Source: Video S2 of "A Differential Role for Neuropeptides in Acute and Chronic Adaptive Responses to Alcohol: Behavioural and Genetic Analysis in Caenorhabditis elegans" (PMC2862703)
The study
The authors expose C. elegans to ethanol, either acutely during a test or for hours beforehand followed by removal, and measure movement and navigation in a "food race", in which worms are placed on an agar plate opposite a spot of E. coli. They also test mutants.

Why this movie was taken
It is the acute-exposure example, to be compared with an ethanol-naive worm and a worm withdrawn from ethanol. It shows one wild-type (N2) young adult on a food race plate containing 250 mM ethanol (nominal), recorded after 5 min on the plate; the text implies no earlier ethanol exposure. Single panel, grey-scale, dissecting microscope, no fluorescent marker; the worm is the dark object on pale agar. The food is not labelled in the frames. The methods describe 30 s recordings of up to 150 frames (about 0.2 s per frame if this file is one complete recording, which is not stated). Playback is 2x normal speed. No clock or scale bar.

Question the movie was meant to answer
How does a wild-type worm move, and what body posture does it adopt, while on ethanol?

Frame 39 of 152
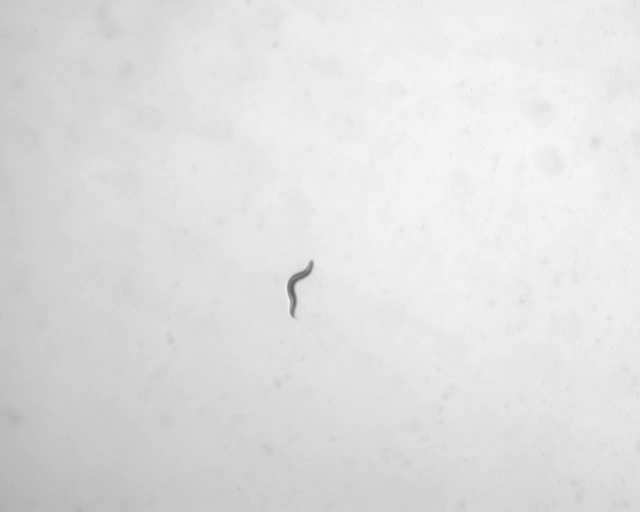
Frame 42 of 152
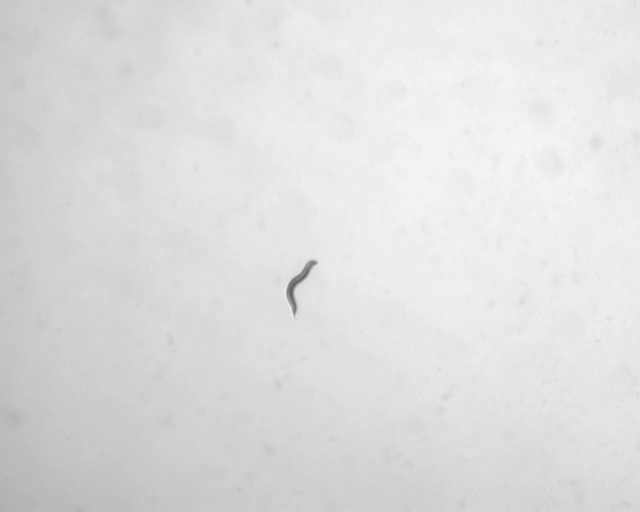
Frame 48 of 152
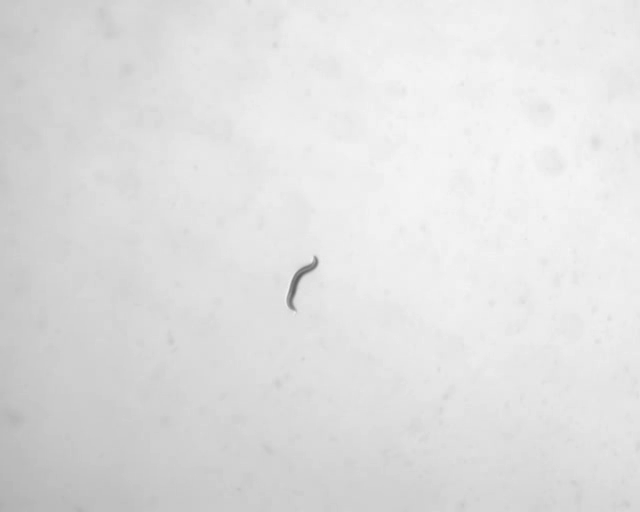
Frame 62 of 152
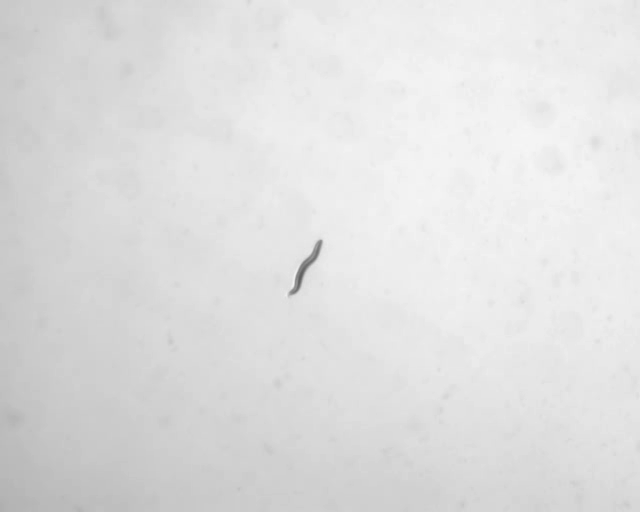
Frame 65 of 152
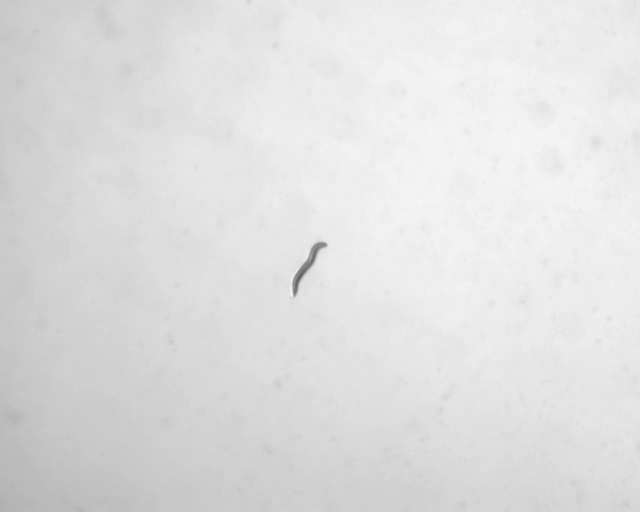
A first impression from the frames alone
The wave runs at a near-normal rate, but most of it is lost as slip, and loss varies with bend depth. Seen in frames: bends keep moving from head to tail while each bend also slides tailward over the agar, so the tail gains little per cycle. Travel is uneven. The deeper S around frames 48-62 gives a large share of the forward movement in few frames, while the shallow cycles at about 66-112 give little. Earlier rough estimates are 10-20% of wave distance gained when shallow and about a third when deep. Inference: the deficit lies mainly in turning rhythm into thrust, not in making the rhythm. This separates propulsion efficiency from the usual measures of speed and bend amplitude.

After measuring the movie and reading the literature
Ethanol worm slips through shallow, irregular bends
In one worm filmed on alcohol, bends kept passing down the body but the worm gained only about one seventh of each wave's distance when bends were shallow and one third when deeper, and simple friction mechanics applied to its measured shapes roughly predicts this.

First, the limits. This is one wild-type worm. The only other acute-ethanol movie, an egl-3 mutant, does not repeat the finding (0 of 1). No naive worm was found crawling with bends this shallow, so gain was never compared at equal bend depth, and friction was not measured.

A crawling worm sends bends from head to tail. Without slip, each bend stays still on the agar and the body advances as fast as the wave retreats. I measured that ratio, the gain.

The first reader's observation holds. With stable background and midlines in every frame, gain was 0.33 in the deeper bout, frames 48-62, and 0.14 in the shallow bout, frames 66-112. The deeper bout gave 36% of the travel in 17% of the frames. Over nine blocks gain rose with curvature (rho 0.82), but body speed alone did so only weakly (rho 0.50, p 0.17). A nearly slip-free synthetic worm reads 0.84 through the same pipeline.

Three of three ethanol-free movies show little or moderate slip: naive wild type 0.8-0.9, naive egl-3 0.6-0.75, withdrawn wild type 0.80-0.96. All bend more deeply. In the egl-3 ethanol movie, two of two analysed forward bouts, also deeper, had gain 0.64-0.73.

Rhythm is probably near normal, 10-12 frames per cycle against 11-13 in naive egl-3, slowing to about 16. Frame intervals are inferred.

Why the slip? Resistive-force theory, given the measured shapes and one drag ratio of 17, predicts sliding with r = 0.87. The ratio fitted to shallow cycles (21) is not lower than that for deep ones (13), so shallow cycles show no extra loss of grip. Giving this worm naive egl-3 grip (25) raises its predicted speed only from 0.0085 to 0.0097 body lengths per frame.

Evidence against a pure bend-depth account: regular synthetic waves of similar curvature gain about twice as much or more at a ratio of 15. Irregular or partly static bends, or lower grip, must supply the rest. The fitted ratio also varies from about 11 to 45 between windows, and naive grip overpredicts the deeper bout (0.026 against 0.019).

So rhythm outlasting thrust is supported for this worm; efficiency separating from bend amplitude is not, since the two covary. Ethanol as the cause is untested.

The source paper reports shallow waveform, uncoordinated bends, lower speed and lower 'efficiency'. Its index compares two path lengths and, recomputed, does not fall in the slipping bout. The mechanics are established. What remains new is a small measurement of a known kind.

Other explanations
1. Lower grip of plate or cuticle. For: fitted K (13-21) lies below naive egl-3 (25) and naive wild type (33-85, imprecise); naive wild type leaves clear trails, this worm none obvious; gain below that of regular synthetic worms. Against: withdrawn wild type fits K of only 10-17 yet gains 0.80-0.96 with deep bends, so low K alone does not give low gain; naive egl-3 also leaves no obvious trail; Fig 5 shows tracks near an acute-ethanol worm. Main cause about 20%; contributor likely enough to keep open.
2. Slower wave rather than slip. Wave speed falls by a third between bouts while body speed falls 3.6-fold. Contributor; main cause about 5%.
3. Tracking or wave-speed artefact. Against: checks and high gain in naive worms by the same code. About 5%.
4. Brief reversals cancelling travel. Reversal near 122-129 and near-stall at 112-121; forward waves are continuous in 39-112. About 5%.

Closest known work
Nearest: PMC2862703 (source, opened): shallow waveform, uncoordinated bends, low speed and low 'efficiency' on ethanol. Left as new: the gain (body over wave speed), its difference between two bouts, and the drag-model account, in one worm.
PMC13518797 (opened at passages): crawling described with linear resistive-force theory; drag anisotropy linked to surface slip; cites Keaveny & Brown 2017 (not opened). Same mechanics; no ethanol finding in the passages read.
PMC2430527 (opened at passages): on agar, speed equals wavelength times frequency with little slip; swimming slips. Same gain concept; no ethanol.
PMC3391229 (opened at passages): agar trails treated as nearly slip-free. Contrast.
PMC3969370 (opened at passages): ethanol lowers bending frequency and bend propagation in liquid; not crawling slip.
PMC11478065 (abstract opening only): ethanol impairs speed and bending amplitude.
PMC4158801 (opened): no match for amplitude terms.
Searches found no paper plotting slip against bend depth on ethanol; titles and abstracts in open PMC only.

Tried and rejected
Tracking artefact: rejected. Stage drift: rejected. Extra loss of grip in shallow cycles: rejected, fitted K is not lower there. Bend depth as the sole cause: not upheld, regular synthetic waves of similar curvature gain about twice as much or more at K=15. Paper's d1/d2 as a slip measure: rejected, it does not fall in the shallow bout. S6 as a replicate: not usable as sustained crawling; other S6 windows are backward or shuttling, including a shallower backward one (110-130, kL 2.56) with ratio 0.14 where the model fit failed. Best-K fits in reversals returned nan or hit the limit and were ignored.

